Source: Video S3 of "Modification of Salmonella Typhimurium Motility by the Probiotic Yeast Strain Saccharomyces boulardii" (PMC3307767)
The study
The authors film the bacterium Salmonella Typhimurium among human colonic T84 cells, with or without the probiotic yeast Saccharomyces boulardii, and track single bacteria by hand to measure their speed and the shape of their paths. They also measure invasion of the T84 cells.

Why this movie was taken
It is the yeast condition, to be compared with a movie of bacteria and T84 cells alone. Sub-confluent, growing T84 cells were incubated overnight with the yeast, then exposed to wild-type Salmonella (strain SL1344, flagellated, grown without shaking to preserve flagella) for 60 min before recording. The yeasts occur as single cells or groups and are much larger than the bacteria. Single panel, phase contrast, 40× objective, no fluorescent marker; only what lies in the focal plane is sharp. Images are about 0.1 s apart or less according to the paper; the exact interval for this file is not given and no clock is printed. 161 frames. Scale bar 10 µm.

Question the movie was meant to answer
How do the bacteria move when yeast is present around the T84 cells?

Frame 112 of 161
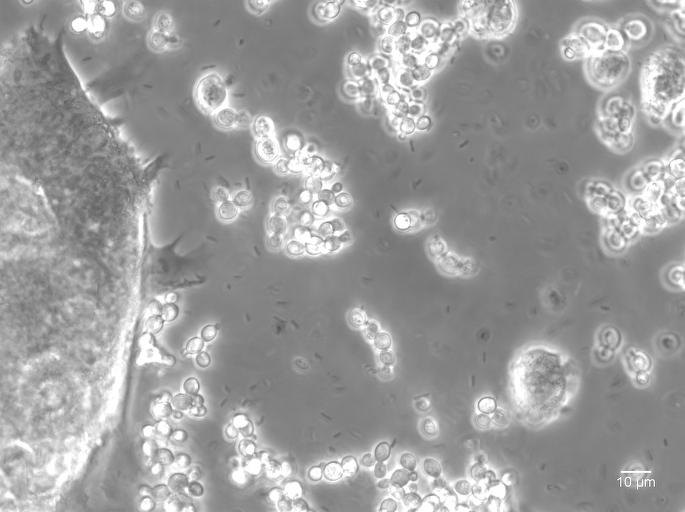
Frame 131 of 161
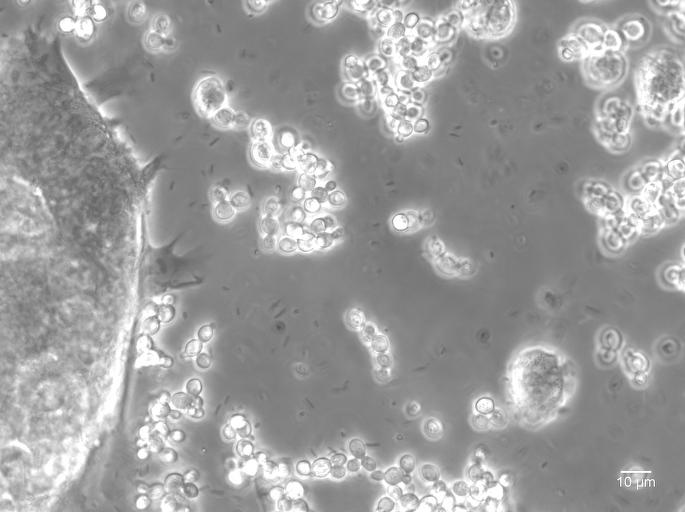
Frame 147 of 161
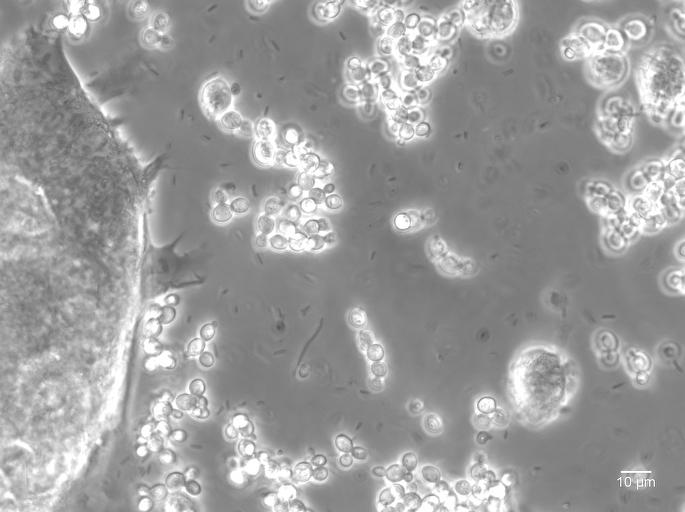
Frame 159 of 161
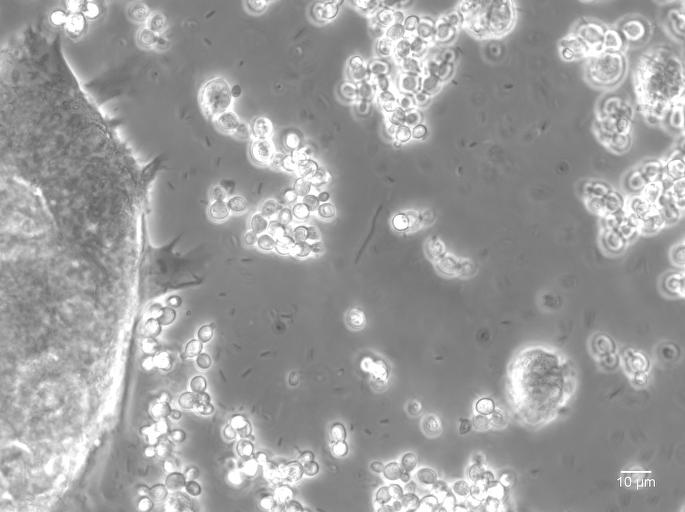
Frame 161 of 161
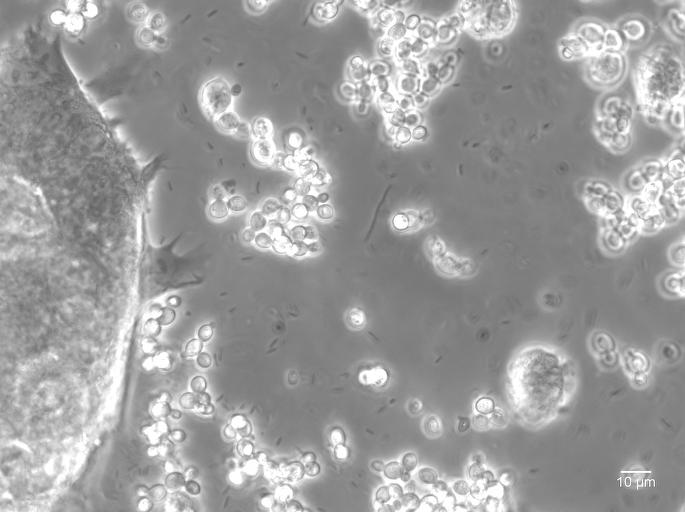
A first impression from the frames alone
A roughly 20 µm filamentous bacterium swims straight through the yeast field as fast as the short running rods. The frames show a thin, slightly wavy body several times longer than its neighbours. It advances along its own axis at about 3.5–4 µm per frame on an almost straight path, passes several yeasts closely, and is neither caught nor reoriented. The background describes only ordinary flagellated rods. Established: blocking septation gives filaments that can keep flagella along their length. Inference: stress in the co-culture (SOS response, yeast products, nutrient state) may produce a few filaments, and their rigidity and averaged propulsion would suppress tumbling. Such cells could escape yeast capture and bias speed and straightness statistics. A long-bodied contaminant or an unseparated chain is possible.

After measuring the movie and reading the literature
A very long bacterium swims past yeast
One bacterium about 20 µm long, roughly six times longer than its neighbours, swims nearly straight between yeast clumps at about the speed of normal bacteria, but a similar, slower and more curving long swimmer appears in the authors' yeast-free movie, so yeast is not needed to explain it.

The tests that would settle cause and identity cannot be run here: a strain marker, a septum stain, and filament counts in the inoculum and in replicate dishes. The one available control came out against the yeast link.

Near the end of the yeast movie one thin, wavy cell emerges from the lower yeast clump and crosses the open medium. It is 20-23 µm long, against about 3.5 µm for motile rods. It advances along its own axis at 3.7 µm per frame, covers 82 µm, and deviates from a line by 0.7 µm RMS. Among 44 short-rod tracks its speed is near the 80th percentile; the linker loses fast rods, so 'as fast as' is fair and 'faster' is not. Short rods chosen for directed motion have a median straightness of 0.95, so its 0.97 is not exceptional. Its shallow wave changes phase between frames; I infer a rolling, slightly helical body, but the flagella are not visible.

Video S5, with T84 cells and no yeast, contains one filament of about 19.4 µm that swims in a wide arc and ends against a rounded T84 cell. It is slow for its movie, at the 19th-26th percentile, with straightness 0.97 in one stretch and 0.81 in the next. Thus 2 of 2 filaments swim, but only 1 of 2 is both fast and straight. A clear filament occurs in 1 of 2 yeast movies and 1 of 2 sub-confluent movies without yeast or beads. A difference in rate cannot be tested with such counts, and some automatic detections were left unchecked.

The paper's text does not mention long bacteria, and no track in Fig. 1B appears to follow this path at the resolution available. Figs 4 and 5 pool tracks without length. Fig. 2 was not opened, and the two supplements were not available.

The mechanics are known. Lengthened E. coli turn less and run straighter, though drug-treated cells over 20 µm slowed. Elongated Enterobacter kept its speed while rolling as a rigid body. The nearest result, SulA-lengthened E. coli, kept its speed, swam straighter and crossed ordered pillars well but became trapped in disordered pores. What is left as new is only the setting: one such cell in a Salmonella, yeast and T84 culture. Whether long cells evade yeast better than short ones is untested.

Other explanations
(1) Yeast or co-culture stress produced this filament. Tests needed: filament counts in the inoculum and in replicate dishes with and without yeast; not possible here. For: it is in the yeast movie. Against: similar filament without yeast (1 movie), none clearly seen in yeast movie S6. One per movie cannot exclude a difference in rate. About 0.1. (2) Contaminating long bacterium. Test needed: strain marker; not available. Against: width and contrast resemble the short rods by eye only (not measured), and a similar cell is in another dish; a shared contaminated stock would also give that. About 0.2. (3) Chain of unseparated cells: septa not resolvable at 0.36 µm/px; about 0.3, compatible with the main explanation. (4) Drift or flow: against, because motion is along its own axis, while nearby yeast moves far less and rods go in many directions; <0.02. (5) Optical artefact, fibre or shed flagellum: against, from sustained axial motion over 20 frames; <0.02. (6) Long cells escape yeast better than short rods: 1 cell, no matched encounter count; many short rods also run straight. Cannot tell.

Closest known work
Nearest: PMC13092526 (opened), SulA-lengthened E. coli: unchanged speed, straighter paths, good passage through ordered pillars, trapping in disordered pores; differs: induced length, microfluidic pillars. PMC9241836 (opened), spontaneously elongated Enterobacter: average speed about 30 µm/s independent of length, rigid-body rolling; differs: species, no host or yeast. PMC5435708 (opened), cephalexin-lengthened E. coli: restricted turning, straighter runs, but slower above 20 µm. PMC7940165 (abstract opening only), simulations of elongated peritrichous bacteria. PMC12345169 (abstract opening only), Salmonella filaments inside macrophages. Left as new: only the setting, one long swimmer in a wild-type Salmonella culture moving among yeast and T84 cells; no new mechanism.

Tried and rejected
First automatic filament search returned no output; replaced by a lighter detector, which finds the S5 filament (139 long detections, frames 84-244) and the main one. Thin detections over 12 µm before frame 137 in the main movie, and those in S2, S6 and S7, were not checked one by one, so no filament frequency is claimed and further filaments are not excluded. Micrometres per frame were not compared between movies because intervals differ; only ranks within a movie were used. Uneven single-frame steps were not read as speed changes. The first reader's link to yeast and the idea that filaments bias the published statistics were not supported.

